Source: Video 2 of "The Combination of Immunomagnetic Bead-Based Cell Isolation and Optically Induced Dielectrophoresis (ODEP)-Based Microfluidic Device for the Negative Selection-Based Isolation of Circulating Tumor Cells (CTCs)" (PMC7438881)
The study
The authors use projected light patterns, which create local electric forces on cells (ODEP), to process mixtures of SW620 cancer cells (model tumour cells) and Jurkat cells (model leukocytes) carrying 50 nm anti-CD45 magnetic beads.

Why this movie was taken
The text cites Videos 1 and 2 together for the first ODEP step; how they differ is not stated. A cell suspension (5 or 10% SW620; which one is not stated) flows at 1.0 µl/min through a T-shaped microchannel, 1 mm wide with a 0.5 mm side channel, at 10 Vpp and 3 MHz. The view appears to be bright field, without fluorescence, so cell type is not colour-coded. Pink areas appear to be projected light. The oblique bar is static, 100 µm wide and set at 15° to the flow. The pink block and grid at upper right are not explained in the text. No scale bar or clock; frame interval and playback speed are not given.

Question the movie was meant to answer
How do cells carried by the flow move when they meet the light bar, and do all cells behave alike?

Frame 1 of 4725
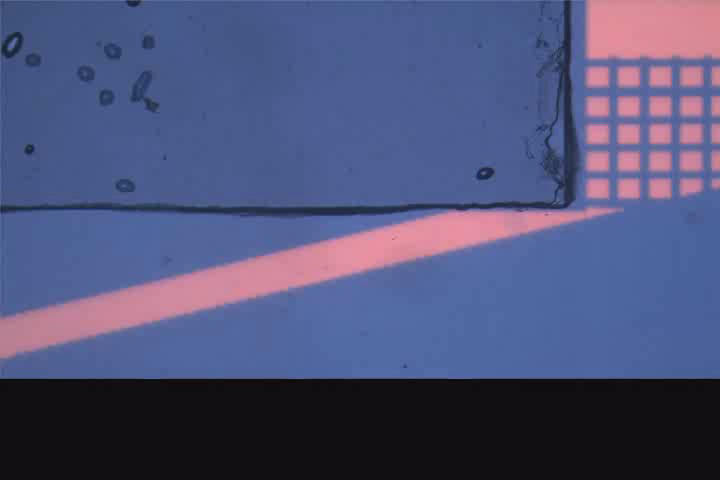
The system is a mixed suspension of SW620 cancer cells, standing in for circulating tumour cells, and Jurkat leukocytes whose surface CD45 holds antibody-coated magnetic beads. Flow drags each cell along the main channel while light sets up a competing force: lit regions concentrate the electric field, and a cell polarized by that uneven field is pulled toward or pushed from the light edge. In dielectrophoresis generally, this force rises steeply with cell radius and also depends on membrane capacitance and cytoplasmic conductivity. Larger SW620 cells would therefore be expected to resist the flow more strongly than smaller Jurkat cells, although bound beads could change the Jurkat response.

The oblique bar tests that balance. A cell held by it should slide along it toward the side-channel mouth, just past the wall corner, while a weakly held cell should cross and continue downstream. This layout suggests flow from the bar's far end toward the junction, but one frame cannot confirm it.

At the start, the bar is lit but nearly unloaded: only a few faint specks lie on or near it, too indistinct to identify as cells. The conspicuous oval bodies lie beyond the channel wall, so they are probably bubbles or defects in the chip rather than suspended cells.

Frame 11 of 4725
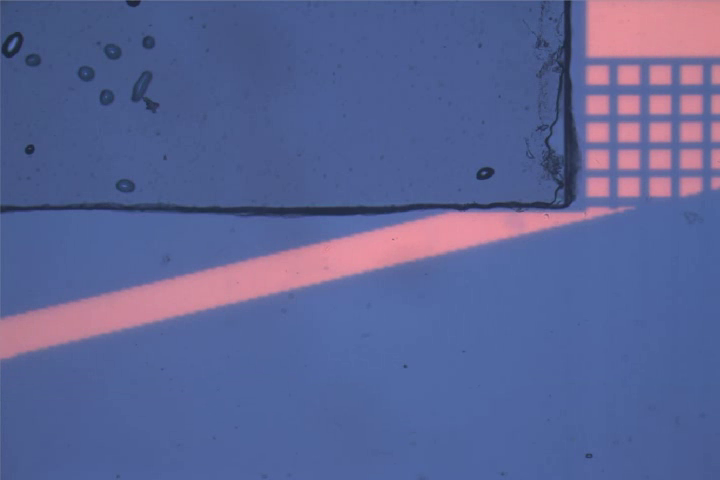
No cell has yet met the light bar, so the contest between flow and the ODEP force has not begun in this view. The specks that can be matched between the frames, including those on the bar and the dark one in the open channel, keep their positions, as does the faint body downstream of the wall corner. They are therefore probably debris or material stuck to the chip surface rather than cells in transit. Going by the bar's 100 µm width, most are also smaller than the roughly 10–15 µm expected of Jurkat or SW620 cells.

This stillness does not show that the bar is holding them, because specks well away from its edges are equally immobile. Either flow has not brought the suspension here yet, or the interval is too short to reveal drift. The newly visible lower channel was missing from the first frame because of incomplete video decoding, and it too contains no stream of cells.

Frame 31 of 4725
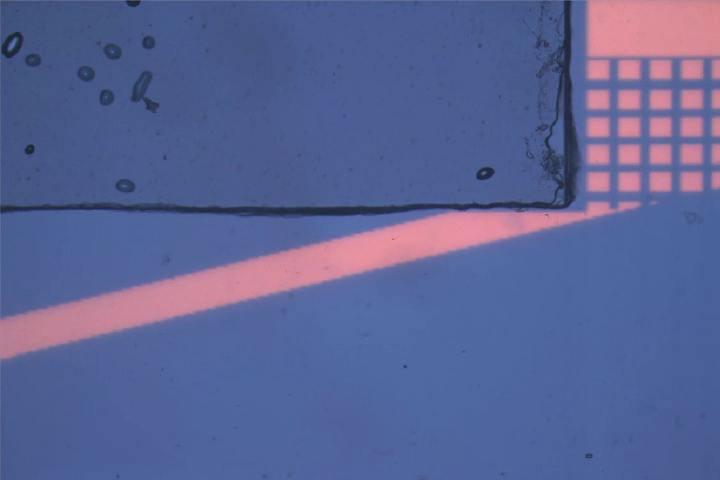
Still no cell has been brought to the light bar by the flow, so neither SW620 nor Jurkat behaviour has been tested yet. What moves is the force field: the grid of lit squares steps about 13 µm up the side channel, roughly one cell diameter judged from the 100 µm bar, then holds still over the last frames. The bar and the block stay fixed, and more of the next row of squares emerges where the grid meets the bar's line.

This suggests the grid is a conveyor. A cell guided to the bar's tip would probably be picked up by the moving light edges and carried into the side channel, where flow along the main channel no longer sweeps it away.

For now it carries nothing visible. A speck within the grid stays put as the squares shift past, and another just beyond the tip is equally fixed, supporting the view that these are stuck debris rather than mobile, polarizable cells.

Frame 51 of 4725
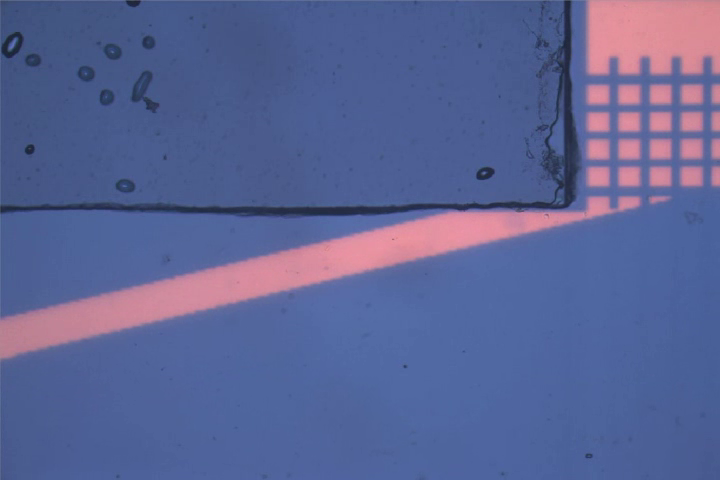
No SW620 or Jurkat cell has yet entered the flow in view, so the light bar is still untested. The conveyor, though, now shows where it would deliver a captured cell. The grid of squares climbs roughly another 14 µm up the side channel before pausing again. Its leading row has run into the fixed block, closing the dark gap between them, while more of a new row emerges along the bar's line.

A cell attracted to the light would probably ride a square and be handed to the block, which may act as a holding zone. For that to work, the pattern must move slowly enough that fluid drag never exceeds the ODEP force. Such small steps fit that need, though without a clock I cannot give a speed.

A speck just beyond the bar's tip is met by the advancing light edge and does not move with it, which favours stuck debris over a cell free to respond.

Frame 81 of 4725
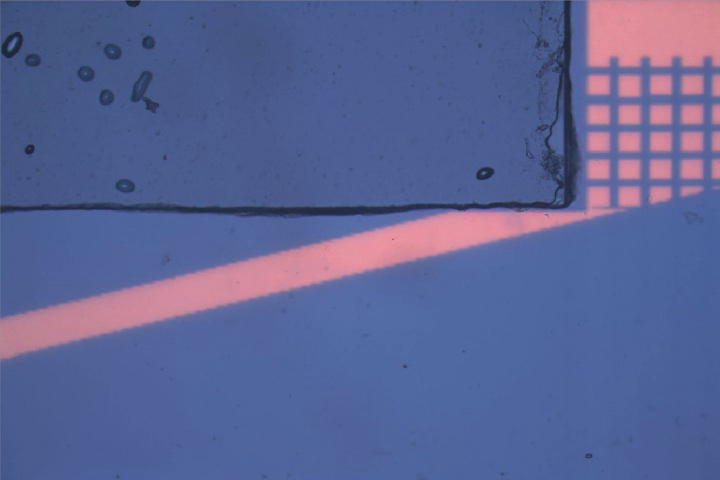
The SW620 and Jurkat cells still have not reached the light bar, so the contest between flow and ODEP force remains untested. The specks in the open channel and near the junction hold position, as before.

The conveyor advances about another 20 µm up the side channel in uneven steps, and its leading row sinks further into the fixed block. At the junction, a full square now separates from the bar's tip behind a dark gap, with the next row starting beneath it. This suggests repeated loading: each new row forms in contact with the bar, then detaches as a separate trap.

Scaled to the bar, the squares are about 50 µm across and the gaps roughly 25 µm. One square could therefore hold several cells, while a gap is only about two cell diameters wide. If cells are attracted to light, those edges would probably tow them upward, but no cell is yet present to show it.

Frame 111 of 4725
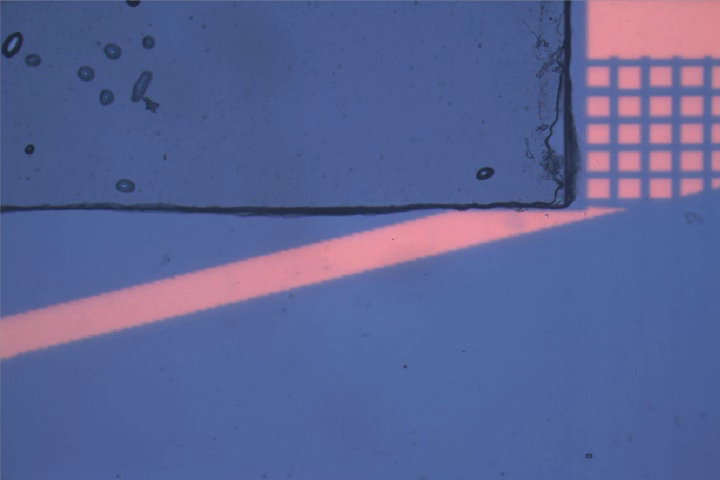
The light bar still has no SW620 or Jurkat cell to act on, and the open-channel specks remain fixed. The grid alone moves, rising about 20 µm in two short steps with a pause between. A cell held at a light edge would have to cover about one cell diameter per step, then could settle during the pause.

At the junction, the dark gap above the bar's tip opens to its full width, while the leading row has almost merged into the fixed block. My claim that each new row forms in contact with the bar needs correcting: only squares near the tip do, while the outer ones emerge along the bar's extended line. A cell slipping off the tip could probably still be caught there.

A square's trailing edge climbs to a speck beyond the tip without towing it, more evidence for stuck debris.

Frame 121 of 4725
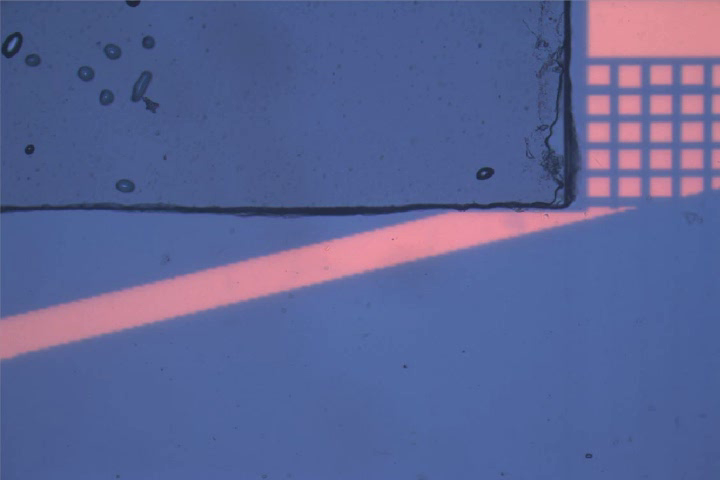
Neither SW620 nor Jurkat cells have arrived, so the force balance at the bar is still untested. The open-channel specks and the faint body beyond the bar's tip stay put, even though the suspension is meant to be flowing.

The conveyor makes only one small step, about 4 µm, less than half the diameter expected for either cell type. That is enough to complete one transfer: the leading row's last lit edges disappear into the fixed block, which now has a smooth border facing a continuous dark gap. A cell attracted to the light and towed by that row would probably be left at or inside the block, with the gap limiting its return to the next row.

At the bar's tip, a second square of the new row begins to form, so the capture edge reaches slightly farther across the side-channel mouth. A mark within the grid does not follow its square, again consistent with stuck debris.

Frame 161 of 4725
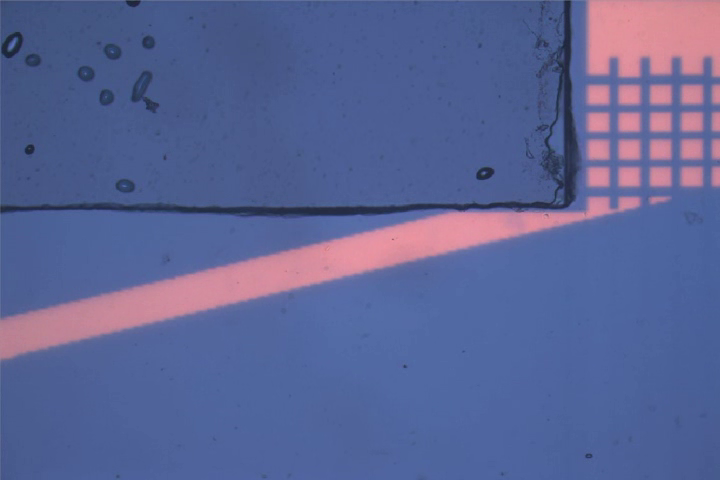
No SW620 or Jurkat cell has yet arrived for the light bar to deflect, while the conveyor begins its next delivery to the block. The grid climbs nearly 30 µm in small steps, about two cell diameters in all. Its leading row first closes the dark gap, then fuses with the block as lit teeth separated by dark slots. This shows that the gap I proposed would limit a cell's return is only temporary: it vanishes into the block as each new row arrives.

The block and leading row now look as they did near frame 51, so one cycle takes about 110 frames for about 78 µm, the spacing between rows. A cell attracted to light would therefore probably be delivered in batches, row by row.

At the bar's tip, the newest row lengthens across the side-channel mouth, widening the possible catch line. The open-channel specks and the faint body beyond the tip remain fixed, still best read as stuck debris.

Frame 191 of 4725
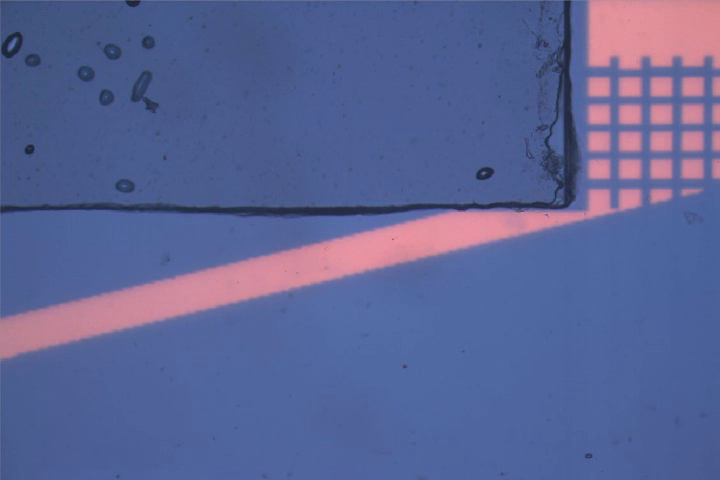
No SW620 or Jurkat cell has reached the bar yet, and the fixed specks, including those on the bar and beyond its tip, show no drift. The channel height and frame rate are unknown, so I cannot tell whether the suspension is still on its way or flow has not started.

The conveyor climbs roughly 20 µm in two unequal moves separated by a pause, about 8 µm and then about 15 µm. The larger move roughly matches one expected cell diameter but is well under a square's 50 µm width. A cell drawn to a lit edge would therefore probably stay within reach of the displaced field and catch up during the pause, provided its ODEP force outweighs drag.

The lit teeth shorten as the leading row sinks into the block. Meanwhile the newest row gains a fourth partial square, extending the possible catch line beyond the bar's tip. The dark lanes between columns stay aligned throughout, so captured cells would probably rise in separate files.

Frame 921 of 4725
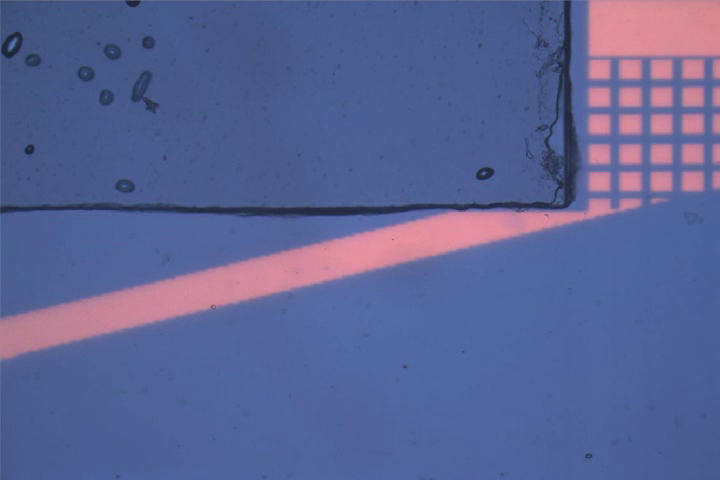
Cells are now in the flow, and one is giving the first test of the light bar. A round body, roughly 13 µm across by the bar's width, has travelled nearly 500 µm along the bar's edge toward the side channel, confirming the flow direction I inferred.

It rides the downstream edge. A cell repelled by light would be stopped on the upstream side, so this one is probably attracted: drag pushes it across the bar, then the field gradient at the far edge pulls back, leaving only motion along the edge. The force is therefore strong enough to deflect the cell without stopping it.

The bar does not deflect everything. A fainter body enters the lit band behind the guided cell, overtakes it at more than twice its speed and leaves the downstream edge on an unchanged, straight course. Other faint bodies cross the open channel as fast. They are blurred as well as fast, so they probably travel high above the chip floor, where flow is quicker and the light-shaped field gradient is weaker; whether they are cells or debris is not clear.

Size suits either SW620 or Jurkat for the guided cell, and the conveyor still carries no visible cell.

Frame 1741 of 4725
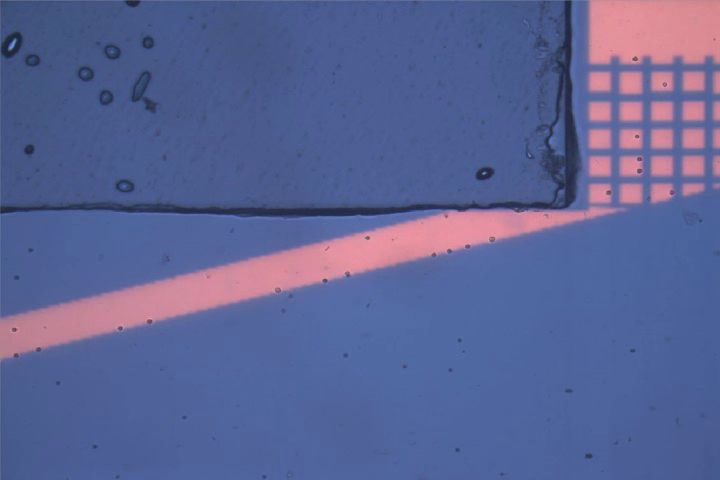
The light bar now feeds cells into the conveyor, which carries them up the side channel as I proposed. Cells arriving from upstream cross the lit band freely and stop only at its downstream edge, which argues against repulsion. They slide off the tip and transfer to squares, where they stay near the downstream edges and rise about 78 µm, one row spacing, per cycle: drag pushes each cell outward while the field gradient at the edge holds it. One square holds two cells, and the leading cell is merging into the block.

Cells on the bar and in the open channel keep more than four-fifths of their usual speed while the grid pauses, so that stepping belongs mostly to the light pattern.

Not all cells are collected. Near frame 1577 one guided cell slipped off the downstream edge after riding it briefly and drifted into the open channel, so the hold on it was marginal. Sharply focused cells in the open channel move only about a quarter faster than guided ones, so they too are probably near the floor rather than out of the light's reach. The two faint bodies just past the bar are stuck debris, present before any cell arrived.

With SW620 only 5–10% of the suspension, many captured cells are probably Jurkat.

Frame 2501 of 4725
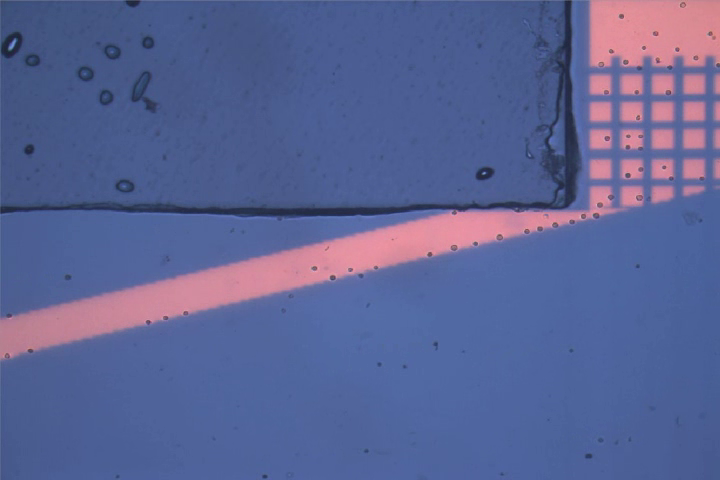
The bar now guides a denser stream of cells, and the conveyor is accumulating them: nearly twenty line its downstream edge, against about eleven before, and the block, almost empty earlier, holds about nine. Those cells rise less than the grid does over a cycle, supporting its role as a holding zone; in a related device, broad illumination likewise attracts and anchors cells (PMC6266761).

Guided cells slow and bunch near the tip, probably because flow weakens beside the wall corner and divides at the junction.

Crowding on the bar costs some cells. At least three, near frames 2097 and 2145, were riding the edge when others came in beside them, then left it and drifted away downstream. Neighbours polarized in the same field probably push each other apart, and that push adds to the drag.

Handover is less orderly than I suggested: some cells leave the tip, cross the dark lane between columns faster than the grid climbs, then stop in a lit square one row up. One square grows from two cells to four this way. Flow into the side channel probably helps carry them, with light attraction catching them.

Larger and smaller cells both follow the bar, so it does not visibly sort by size, and SW620 and Jurkat cells are probably both collected.

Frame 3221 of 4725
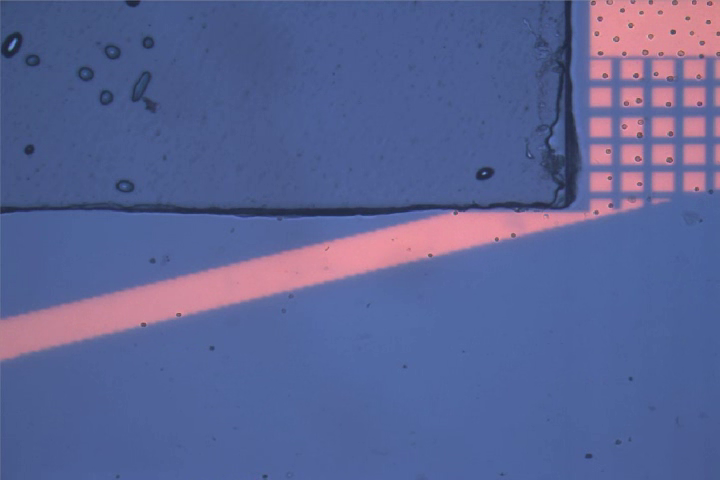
The block has become a crowded store, with nearly thirty cells against about nine, while the bar's supply has thinned to about five guided cells plus a few at its tip. Fewer cells also pass in the open channel, so the suspension arriving is probably sparser, and the store reflects accumulated deliveries rather than faster capture.

The stored cells do not clump but stay spread out, with nearest neighbours about 40 µm apart. In simulations, particles of like polarization in a plane across the field repel one another (PMC6190311), which would explain this spacing, although delivery in separate columns may contribute. The same repulsion probably lies behind further losses from the bar: near frames 2505, 2640 and 2985, at least four guided cells leave its edge when neighbours close in, and drift off into the open channel.

Correction: handover to the block is not one-way. Three cells in one row lag as it merges, drop into the reopening gap and are caught by the next row, while their neighbours lodge at the block's border. Crowded cells probably repel newcomers there, though weaker attraction or surface sticking could also make cells lag.

Without labels, I cannot say whether the lagging or lost cells are SW620 or Jurkat.

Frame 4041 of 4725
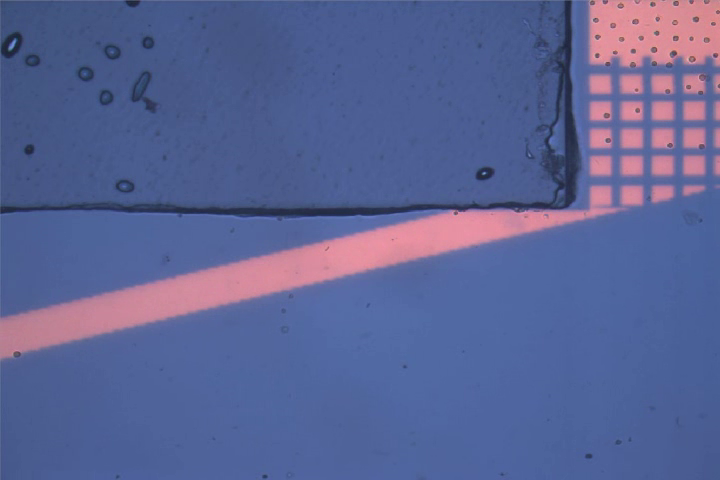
The supply of cells has nearly run out, so the device is mainly clearing its last catch. The bar is empty except for one cell arriving on its downstream edge, and the newest rows at the junction are unloaded. A faint, out-of-focus ring-like body still drifts down the open channel, so the flow has not stopped. The incoming suspension has probably thinned, perhaps through settling or clearing of the sample upstream.

Captured cells remain held: those in the lower loaded squares keep to the downstream edges and rise one row per cycle. The block now stores about 35 cells, still about 40 µm from their nearest neighbours apart from one apparent touching pair at the border, which fits mutual repulsion between polarized cells.

Entry stays imperfect. In at least one column, a cell at the block's border ends up in the next row as the lit teeth retract, supporting two-way exchange there. Larger and smaller cells gather side by side at this border, so size does not visibly separate them, and SW620 and Jurkat cells cannot be told apart.

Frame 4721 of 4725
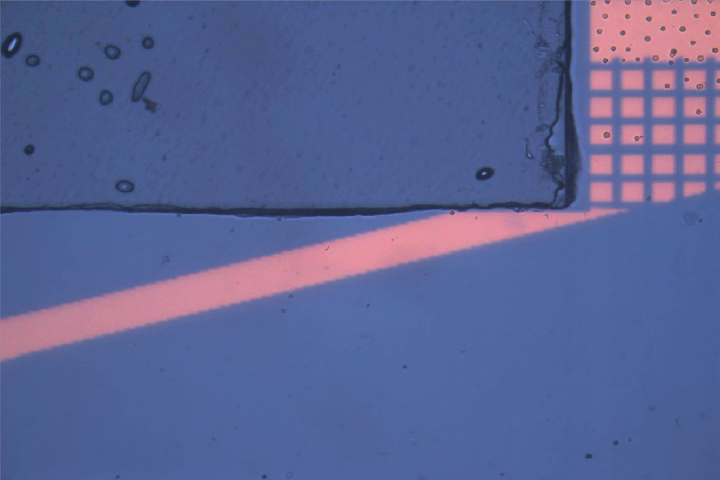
The bar has delivered its last two cells, and the device now mostly shuffles cells it has already caught. A larger cell led along the edge and a faster, smaller one behind closed the distance from about 200 µm to about 55 µm, then held it at the leader's pace for the rest of the ride. That steady gap is good evidence that neighbours held on the same light edge repel one another, here without any column pattern to space them. Both are now in the lower grid and rise almost one row per cycle, so the pattern still tows cells where there is room.

Near the block, transport has stalled. As each row closes the gap, border cells drop roughly 25 µm onto its lit squares, then return as the row merges. Two cells just below also rise and fall, ending the cycle about where they began. The stored count stays near 35, so the visible border is a crowded queue. This two-way motion makes the surface sticking I suggested at frame 3221 unlikely for these cells; repulsion from stored neighbours, plus attraction to the arriving light, fits better.

Overall, most cells seen meeting the bar were attracted and guided, whatever their size, but a minority slipped off its edge, mostly where it was crowded. This step therefore looks like collection rather than sorting of SW620 from Jurkat, though without labels neither type's response can be established.

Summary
The device sets drag from flow against ODEP force. Most cells carried onto the lit bar cross it and are held at its downstream edge, so drag moves them only along it, to the side-channel mouth. A stepping grid of lit squares then tows them up to a fixed lit block.

No cell had arrived through frame 191, while the grid already cycled, one row (about 78 µm) roughly every 110 frames. By frame 921 one cell was riding the bar, and by 1741 cells were transferring to squares. Near 2501 nearly twenty lined the bar and the block held about nine. By 3221 it held nearly thirty while supply thinned. By 4041 the bar was almost empty and the store had levelled off near 35 in view, where it stayed to 4721; two last cells rode the bar in between. Near the block, border cells moved back and forth as rows merged and retracted, for several cycles, roughly frames 3500–4150, and again at the end.

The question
Answered for behaviour, not for cell type. Most cells meeting the bar are neither stopped nor repelled: they cross the light, settle on its downstream edge, slide toward the side channel and are taken up by the grid (921, 1741, 2501). This is the behaviour expected of attraction to light, and larger and smaller cells both show it.

Not all behave alike. At least eight guided cells slip off the edge into the open channel (about 1577, 2097, 2145, 2505, 2640 and 2985), mostly as neighbours crowd in. Near 921 a fast, blurred body, not certainly a cell, crosses the bar without deflecting. In the lower-magnification companion movie the bar reaches nearly across the channel; if it does here too, the focused cells in the open channel have probably already got past it upstream. Without labels, SW620 and bead-bearing Jurkat cells cannot be compared. The movie shows collection with some loss, not separation.

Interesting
1. Held cells stay apart: about 40 µm between neighbours in the store (3221–4721), and about 55 µm between the last two cells on the bar, where the faster follower closed in and then matched its leader. Like-polarized particles repel in simulations (PMC6190311), which would limit clumping of bead-coated leukocytes around tumour cells. Fairly sure. Test: switch the field off, or vary voltage, and measure spacing.

2. Crowding probably costs cells. Repulsion may push riders off a full bar, and border cells shuttle with each merging row while the store is near 35, so rare tumour cells could be lost or left queuing. The slips and shuttling are clear; the cause is a guess, and thinning supply also explains the plateau. Test: dilute the suspension and count losses, and continue feeding with blocks of different size.

3. Escaping cells may differ from guided ones. They could be dead or leaky cells, whose altered cytoplasmic conductivity weakens polarization, heavily beaded Jurkat cells, smaller cells, or cells travelling too high above the chip floor. The slipped cells were in focus and measured about 12–15 µm, within the range of guided cells, so height and size do not obviously explain them. Low confidence. Test: label SW620 and Jurkat differently, add a viability dye, vary bead load, and track focal height at the bar.

